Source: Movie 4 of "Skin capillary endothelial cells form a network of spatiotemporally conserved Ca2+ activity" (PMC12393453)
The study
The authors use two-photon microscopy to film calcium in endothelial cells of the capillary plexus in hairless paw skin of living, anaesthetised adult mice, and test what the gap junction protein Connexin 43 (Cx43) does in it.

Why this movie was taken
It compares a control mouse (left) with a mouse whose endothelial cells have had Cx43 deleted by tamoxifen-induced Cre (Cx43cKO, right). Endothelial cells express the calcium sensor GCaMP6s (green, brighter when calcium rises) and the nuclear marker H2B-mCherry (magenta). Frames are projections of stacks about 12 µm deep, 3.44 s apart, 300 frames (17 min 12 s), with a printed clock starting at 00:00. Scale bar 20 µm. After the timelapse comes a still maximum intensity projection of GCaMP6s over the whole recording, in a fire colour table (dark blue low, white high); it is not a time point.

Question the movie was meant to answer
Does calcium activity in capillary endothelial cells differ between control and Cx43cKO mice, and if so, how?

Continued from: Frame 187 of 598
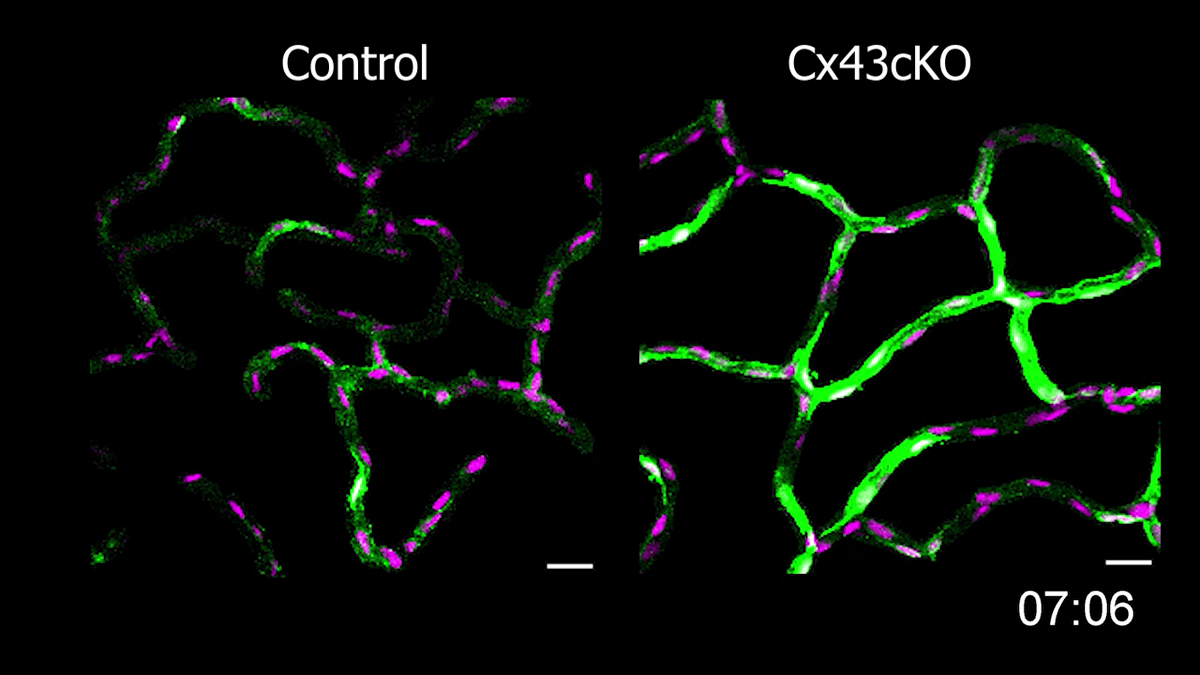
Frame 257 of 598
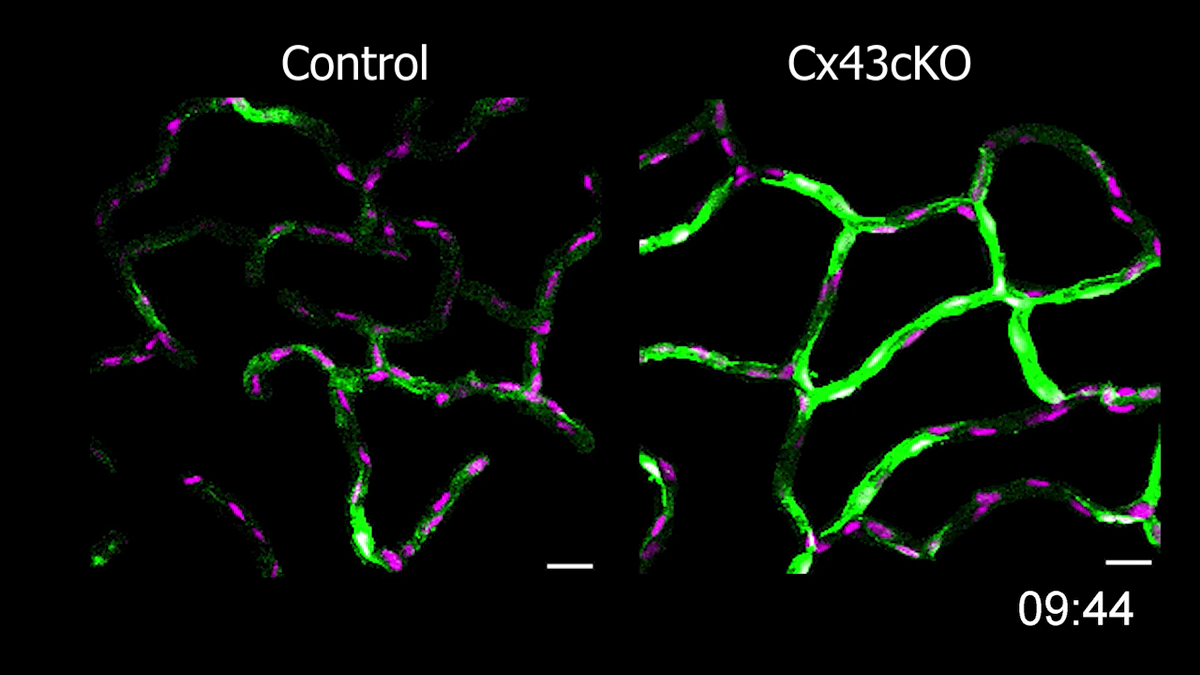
Control endothelial cells keep firing, clearing and refiring, mostly over seconds to tens of seconds. At the lower bend, the cell farther up the left limb has cleared by 07:34, when the cell below it and the right limb are both strongly active. Both decline by about 08:05. The right limb rises again at 08:46 and peaks at 09:03–09:10, when the apex is also strongly active; the apex refires near 09:24 and the lower left limb flares from 09:41. Neighbours here sometimes overlap and sometimes alternate, with no fixed order, so a relay is not established. In the curved upper vessel, activity shifts to its open end at 07:58 and back to the arch by 08:22. The upper-left vessel fires near 08:49, and the top vessel builds to a separate flare by 09:44.

In the Cx43cKO plexus, most central cells remain high, approaching ten minutes. Beside them the upper-right junction cell fires in bursts, from 07:34 to about 08:00 and again near 08:08, 08:36 and 08:49–09:03, and the left horizontal vessel rises and falls repeatedly. The dim segment below the left junction sinks further by 09:44. Local regulation therefore persists. Elsewhere, continued entry or release probably offsets pumping, though a high sensor signal could exaggerate the plateau.

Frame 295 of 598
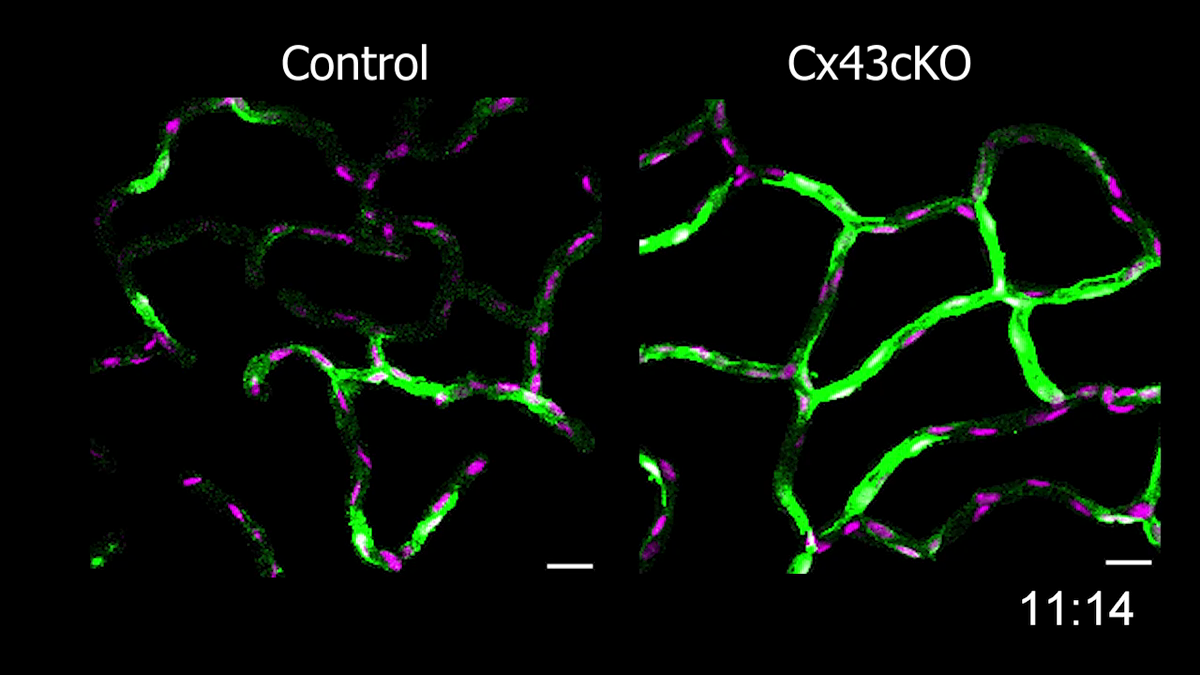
Control endothelial cells are still clearing and refiring, and several sites become active together at the end. At the lower bend, the left-limb cell stays high to 09:58, recovers by 10:15 as the right limb rises moderately, refires by 10:36 and then holds its calcium without a break, still high when the right limb flares at 11:14. Firing therefore alternates at one moment and overlaps at another, which suits independent release cycles or loose coupling better than a strict handover. The short connecting segment rises near 10:00 and 10:43. The top vessel makes its strongest flare so far at 10:50–11:00. By 11:10–11:14, the stretch right of the segment, the right-hand junction, the lower left-side cell and the upper-left vessel are all high. Such separated sites argue against one spreading wave; independently timed cells would produce an overlap this large fairly often, so a shared input such as a change in flow is not required.

In the Cx43cKO plexus, most central cells stay high past eleven minutes. The upper-right junction cell fires again from 10:46 to about 11:00 and has cleared by 11:07, as the upper-right loop rises briefly, so local rises and recovery continue beside a plateau that probably reflects sustained calcium entry or release.

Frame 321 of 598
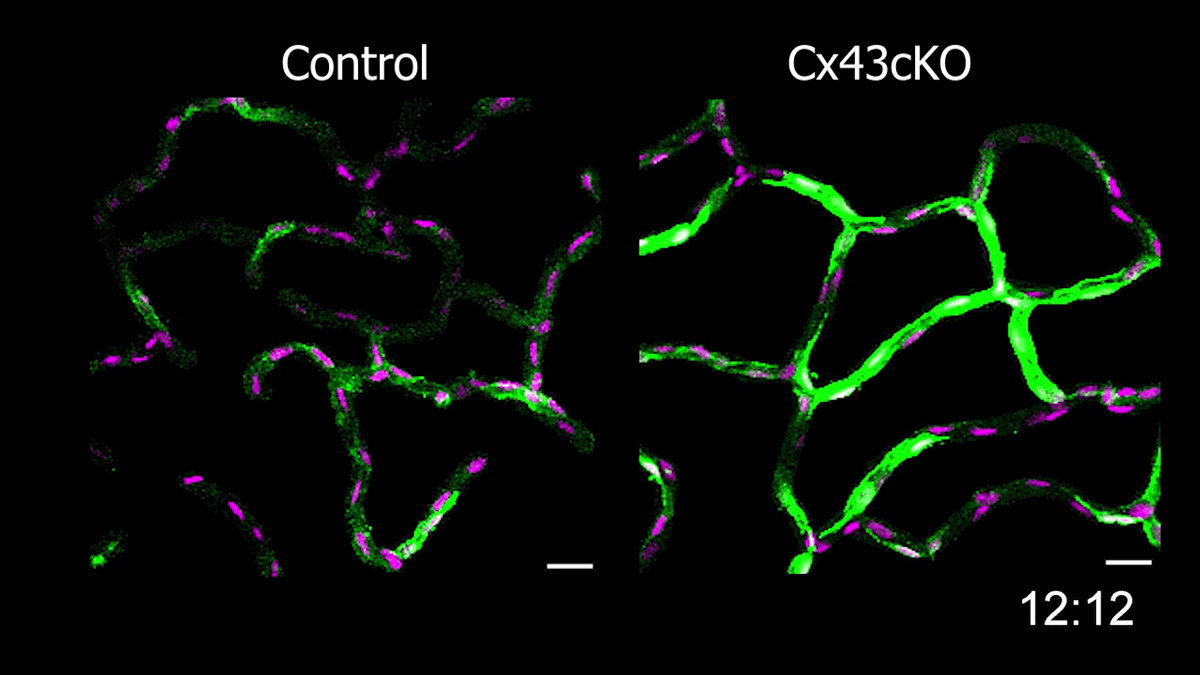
Control endothelial cells mostly recover from the overlapping flares at 11:14, but each on its own schedule, as expected if the sites were firing independently. The upper-left vessel is largely down by 11:34, while the stretch right of the short connecting segment stays high to about 11:41 and is low by 12:02. The left limb of the lower bend holds its calcium until about 11:45, more than a minute in all, then clears, so even a control cell can sustain a rise but still resets. The short segment itself peaks at 11:21, is low by 11:41 and briefly rises again near 12:00. The lower left-side cell dips and rises repeatedly, with peaks at 11:31 and 11:58, suggesting repeated release and reuptake. In the curved upper vessel, the arch is active at 11:34–11:41, then the open end rises weakly by 12:12; that gap is too long to show direct spread. The lower bend's right limb refires by 12:12 after its left limb has declined.

In the Cx43cKO plexus, the same central cells remain high past twelve minutes. The upper-right junction cell pulses at 11:41–11:48 and again from 12:02, while the left horizontal vessel dips near 11:41 and recovers by 12:02, so brief release and recovery continue right beside the sustained elevation.

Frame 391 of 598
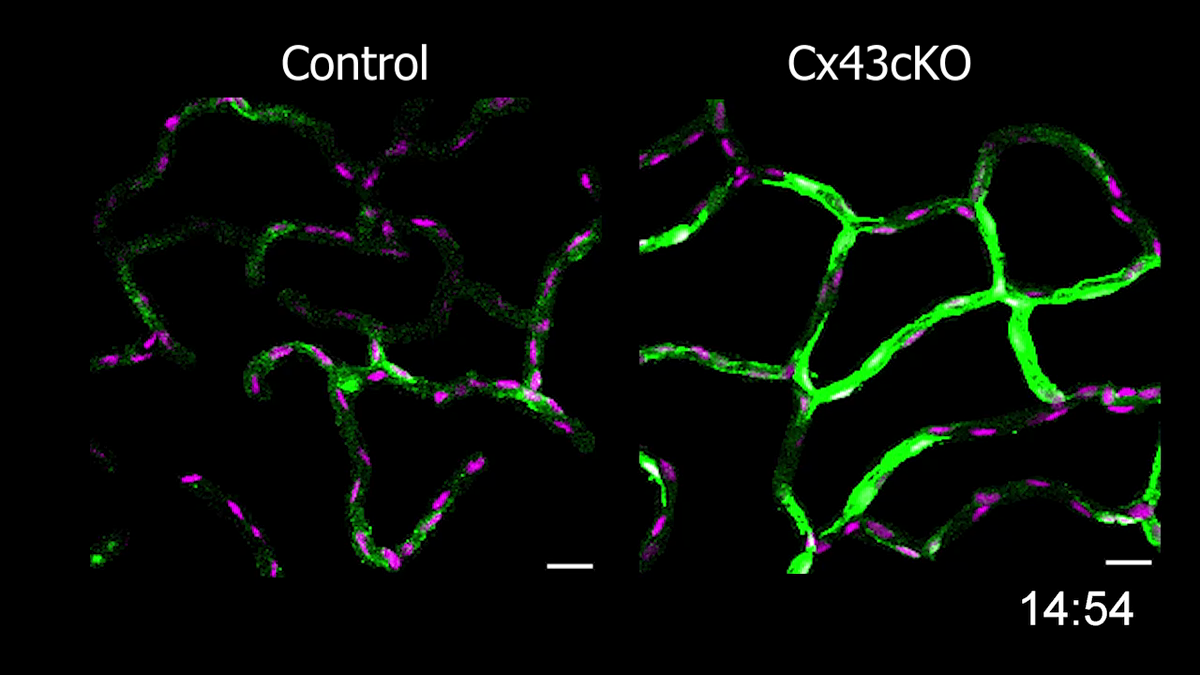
Control endothelial cells keep clearing and refiring, but between 14:26 and 14:54 few are strongly active. At the lower bend, the right limb holds its calcium from 12:12 to 12:40, has largely recovered by 13:04, is up again at 13:59–14:26 and is near baseline at 14:54, so this cell still resets between episodes; the left limb stays low throughout. The short connecting segment rises to 13:04, and the stretch to its right is high from 13:14 to 13:31. A lag of 10 s or so would fit coupling, but one pair of events cannot show spread. The upper-left vessel fires from 12:43 to 13:14 and again around 13:59–14:09, and the arch of the curved upper vessel from 13:31 to 13:52.

In the Cx43cKO plexus, the central cells stay high to almost fifteen minutes. Beside them, the cell just below the left junction and the stretch between the upper junctions rise at 12:40 and are lower by 13:04, the left base of the loop peaks near 12:29, and the upper-right junction cell pulses near 12:26, 12:50, 14:13 and 14:33. Short events thus occur right next to the plateau without ending it, suggesting that entry or release is sustained cell by cell rather than clearance failing throughout the vessel.

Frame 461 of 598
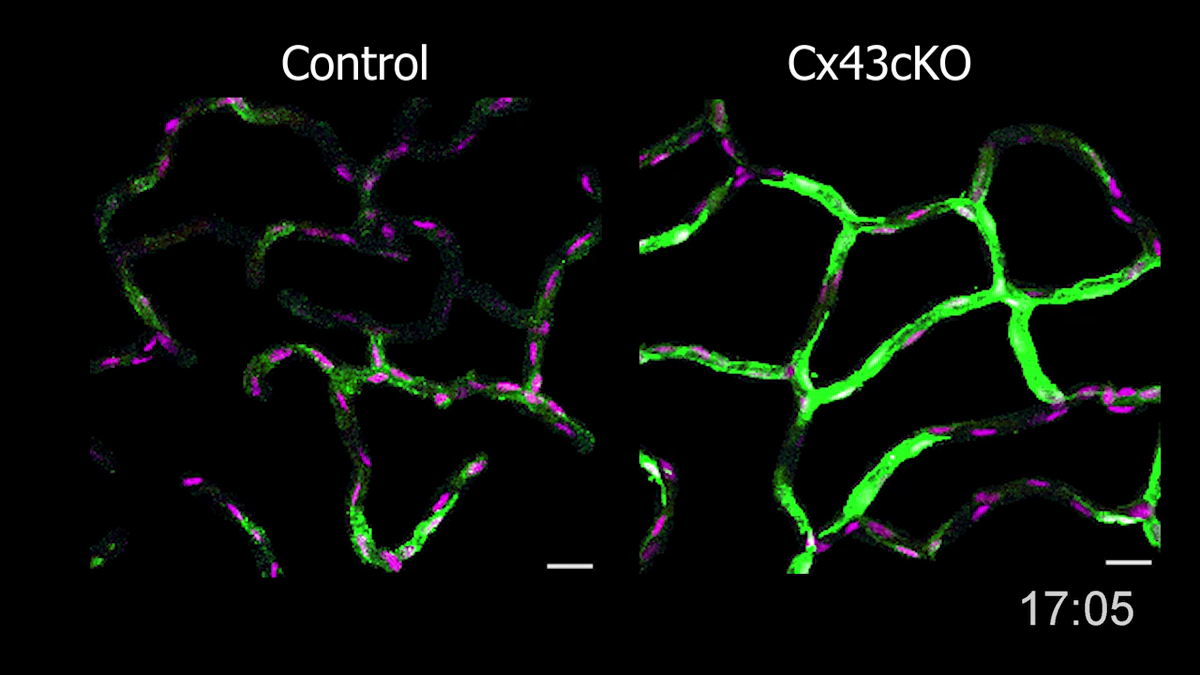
Control endothelial cells fire, clear and refire to the end of the recording, so the quiet network at 14:54 was a lull, not a decline. The open end of the curved upper vessel and the lower left-side cell flare at 15:01–15:04. The stretch right of the short connecting segment flares at 15:18–15:28, is low by 15:46, and flares again at 16:41 alongside the open end; both have cleared by 17:05. At the lower bend, the left limb flares at 15:42, both limbs are low at 16:13, and the right limb flares at 16:41, with the left rising again by 17:05. The quiet gap of most of a minute between limbs argues against a direct handover.

In the Cx43cKO plexus, essentially the same central cells stay high to 17:05, probably by continuing entry or release, while the upper-right loop stays low. Between these extremes, the upper-right junction cell still fires, near 15:56–16:03, 16:44 and 17:05. Each cell therefore keeps its own pattern, persistent, pulsing or quiet, though saturated display or sensor expression could contribute. The last frame holds that clock while blending into the summary projection, so its slight tints are not new activity.

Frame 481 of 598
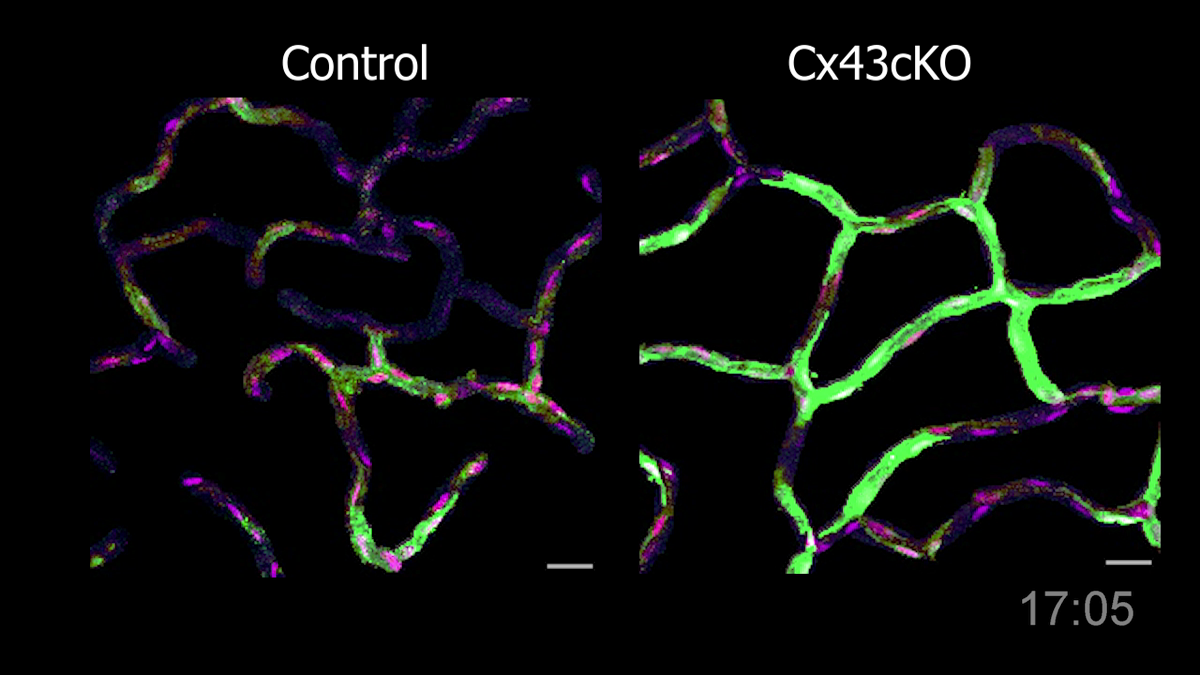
Neither plexus advances in time here: the clock stays at 17:05 while the last calcium image blends into the summary of each site's highest GCaMP6s signal. The warmer tints appearing along vessels are therefore a record of past activity, not cells firing now.

Even part-blended, that record hints at which cells ever signalled. In the control, the upper-left branch and the arch of the curved upper vessel gain warmth, fitting their earlier transients, while the loop above the short connecting segment and most of the upper branch stay at the low end, so those cells probably remained near baseline throughout. Active control cells seem to be a subset of the network.

In the Cx43cKO plexus, the stretch linking the upper-left and left junctions also warms, consistent with the higher calcium it had at times, whereas the dim stretch below the left junction stays mostly low. Peak signal discards duration, so a brief control flare and a mutant plateau could look alike; the timelapse remains the evidence for persistence.

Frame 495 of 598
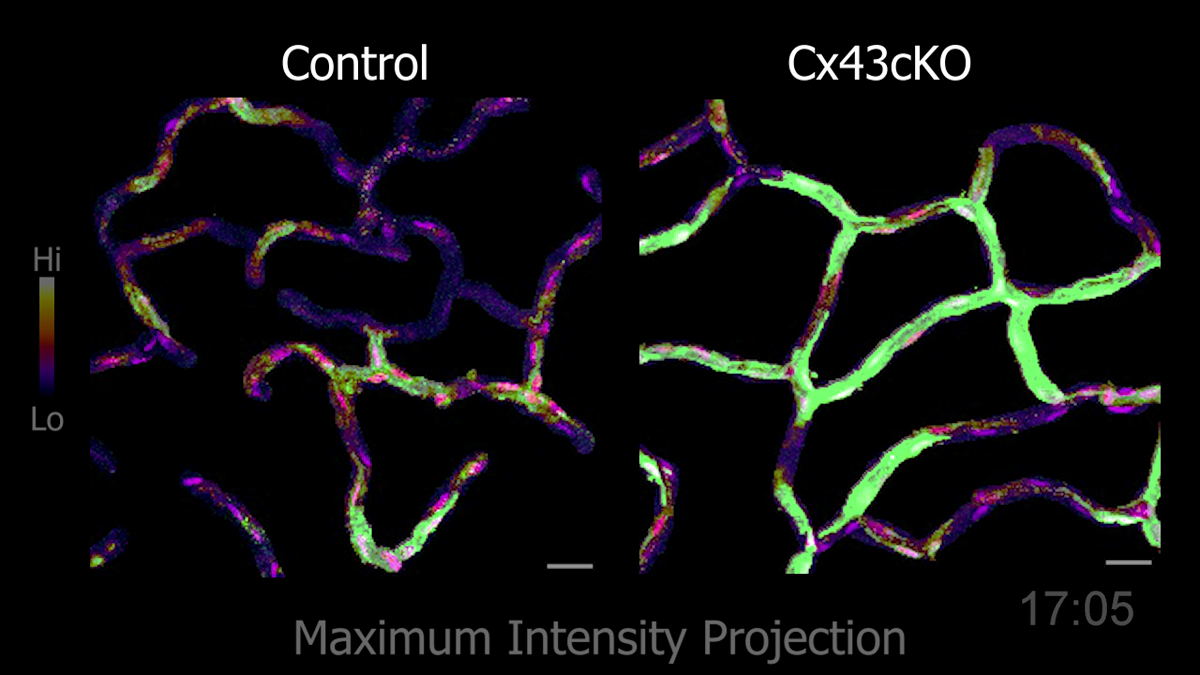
Neither plexus moves on in time: the clock stays at 17:05 while the summary of peak GCaMP6s signal strengthens over the last calcium image, so no cell is newly active.

As the peak record clears, control activity appears patchy on about the scale of single cells or short groups. The arch of the curved upper vessel, the lower left-side cell and a stretch of the top vessel reach high levels, yet adjoining stretches stay low. Even with Cx43 present, then, strong rises often stop short of neighbouring cells; coupling is probably selective or weak, or the transferred signal often falls below the threshold for release. Low stretches could also contain cells with little sensor.

In the Cx43cKO plexus, the upper-right loop and lower vessels show intermediate peaks beside the persistent segments, supporting cell-by-cell differences rather than a uniform rise. The blend still includes the final image, so peak levels cannot yet be compared reliably between the mice.

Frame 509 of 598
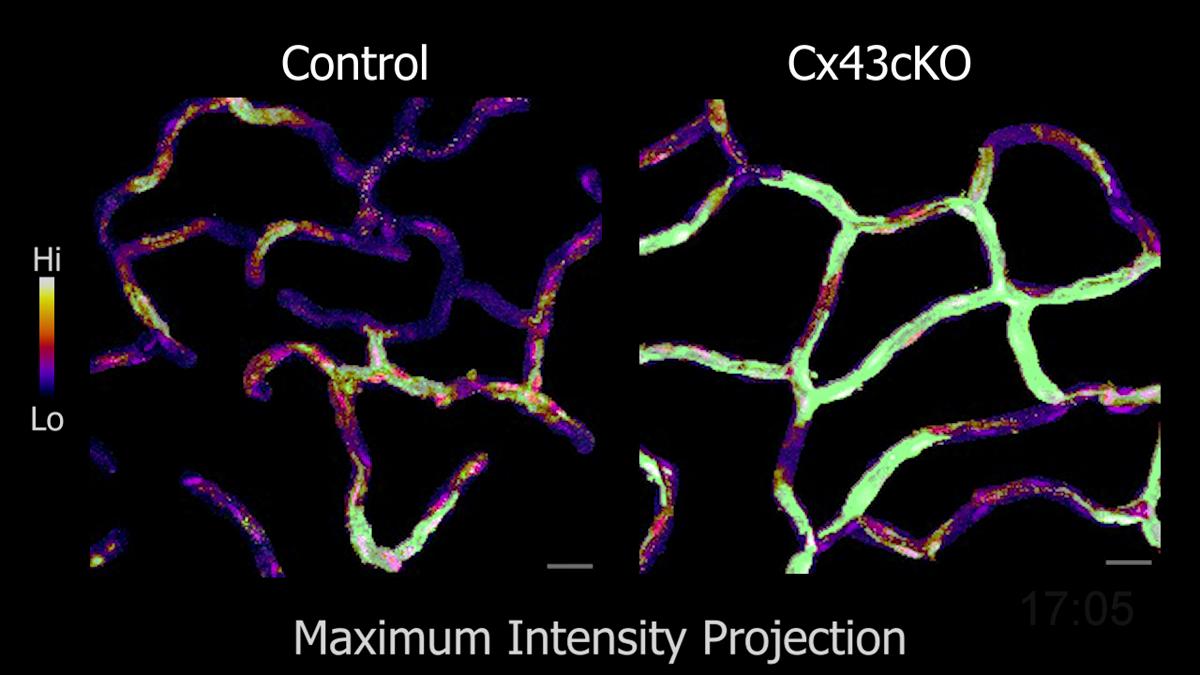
No new calcium event occurs in either plexus: the clock remains at 17:05 as it fades, and the summary of peak GCaMP6s signal is still replacing the last timelapse image.

The peak record already shows two arrangements of active control cells. Around the short connecting segment, high peaks cover the segment, the junction to its left and the stretch to its right, then a low patch separates these from intermediate and high peaks toward the right-hand junction. Along the left side and top vessel, high patches are separated by longer low stretches. Cells in the first group may share coupling or a local stimulus, while those in the second seem to signal more independently. However, a peak record cannot show whether neighbours fired together or minutes apart.

In the Cx43cKO plexus, the persistent segments still show the blended last image strongly, so their peaks cannot yet be judged. The low and intermediate stretches beside them remain distinct, again indicating differences between cells rather than a uniform rise.

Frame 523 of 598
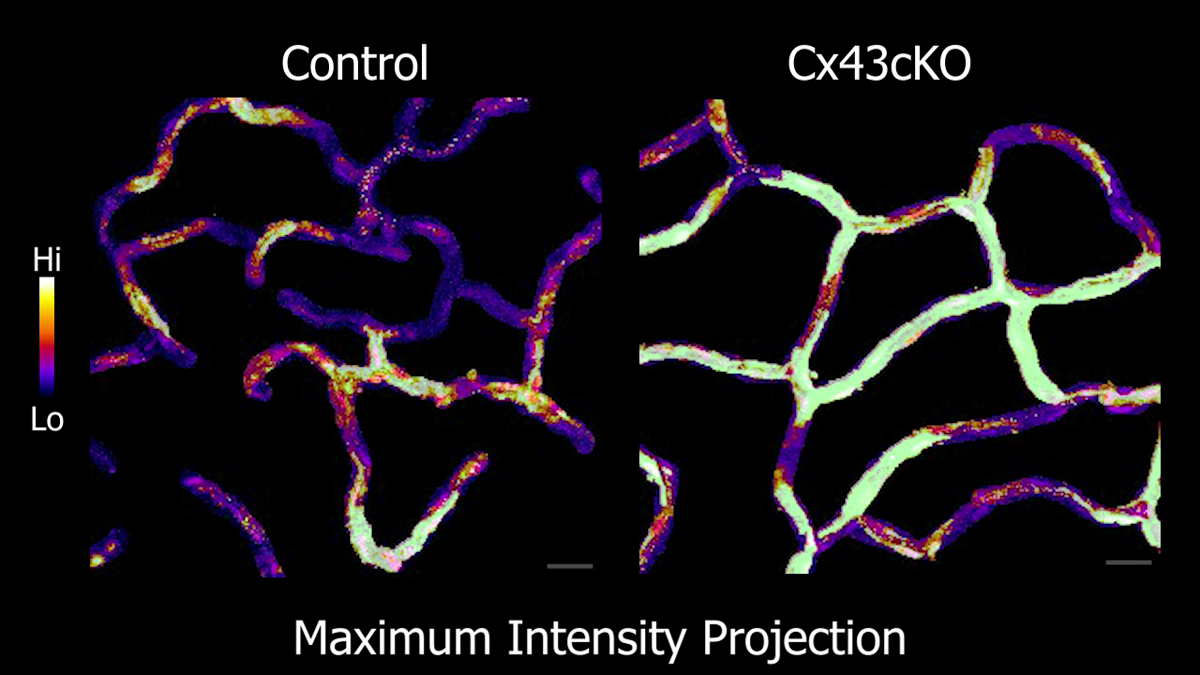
Neither plexus signals anew here: the clock has gone and the summary of peak GCaMP6s signal has almost replaced the last calcium image.

Peak height alone does not separate the mice. Control cells in the short connecting segment and lower bend reach the top of the scale, as do the persistent Cx43cKO segments, although saturation could hide differences above it and the two scales may not match. With the timelapse, this points to how many cells rise and how long they stay up as the main difference.

High cells border low ones in both plexuses. The control short segment peaks strongly while the loop it joins stays low, and in the Cx43cKO a low stretch lies just below the bright left junction. Having Cx43 therefore does not guarantee spread. Probably Cx43 normally helps restrain or terminate activity, perhaps by letting messengers dissipate into neighbours, but the peak record cannot test that.

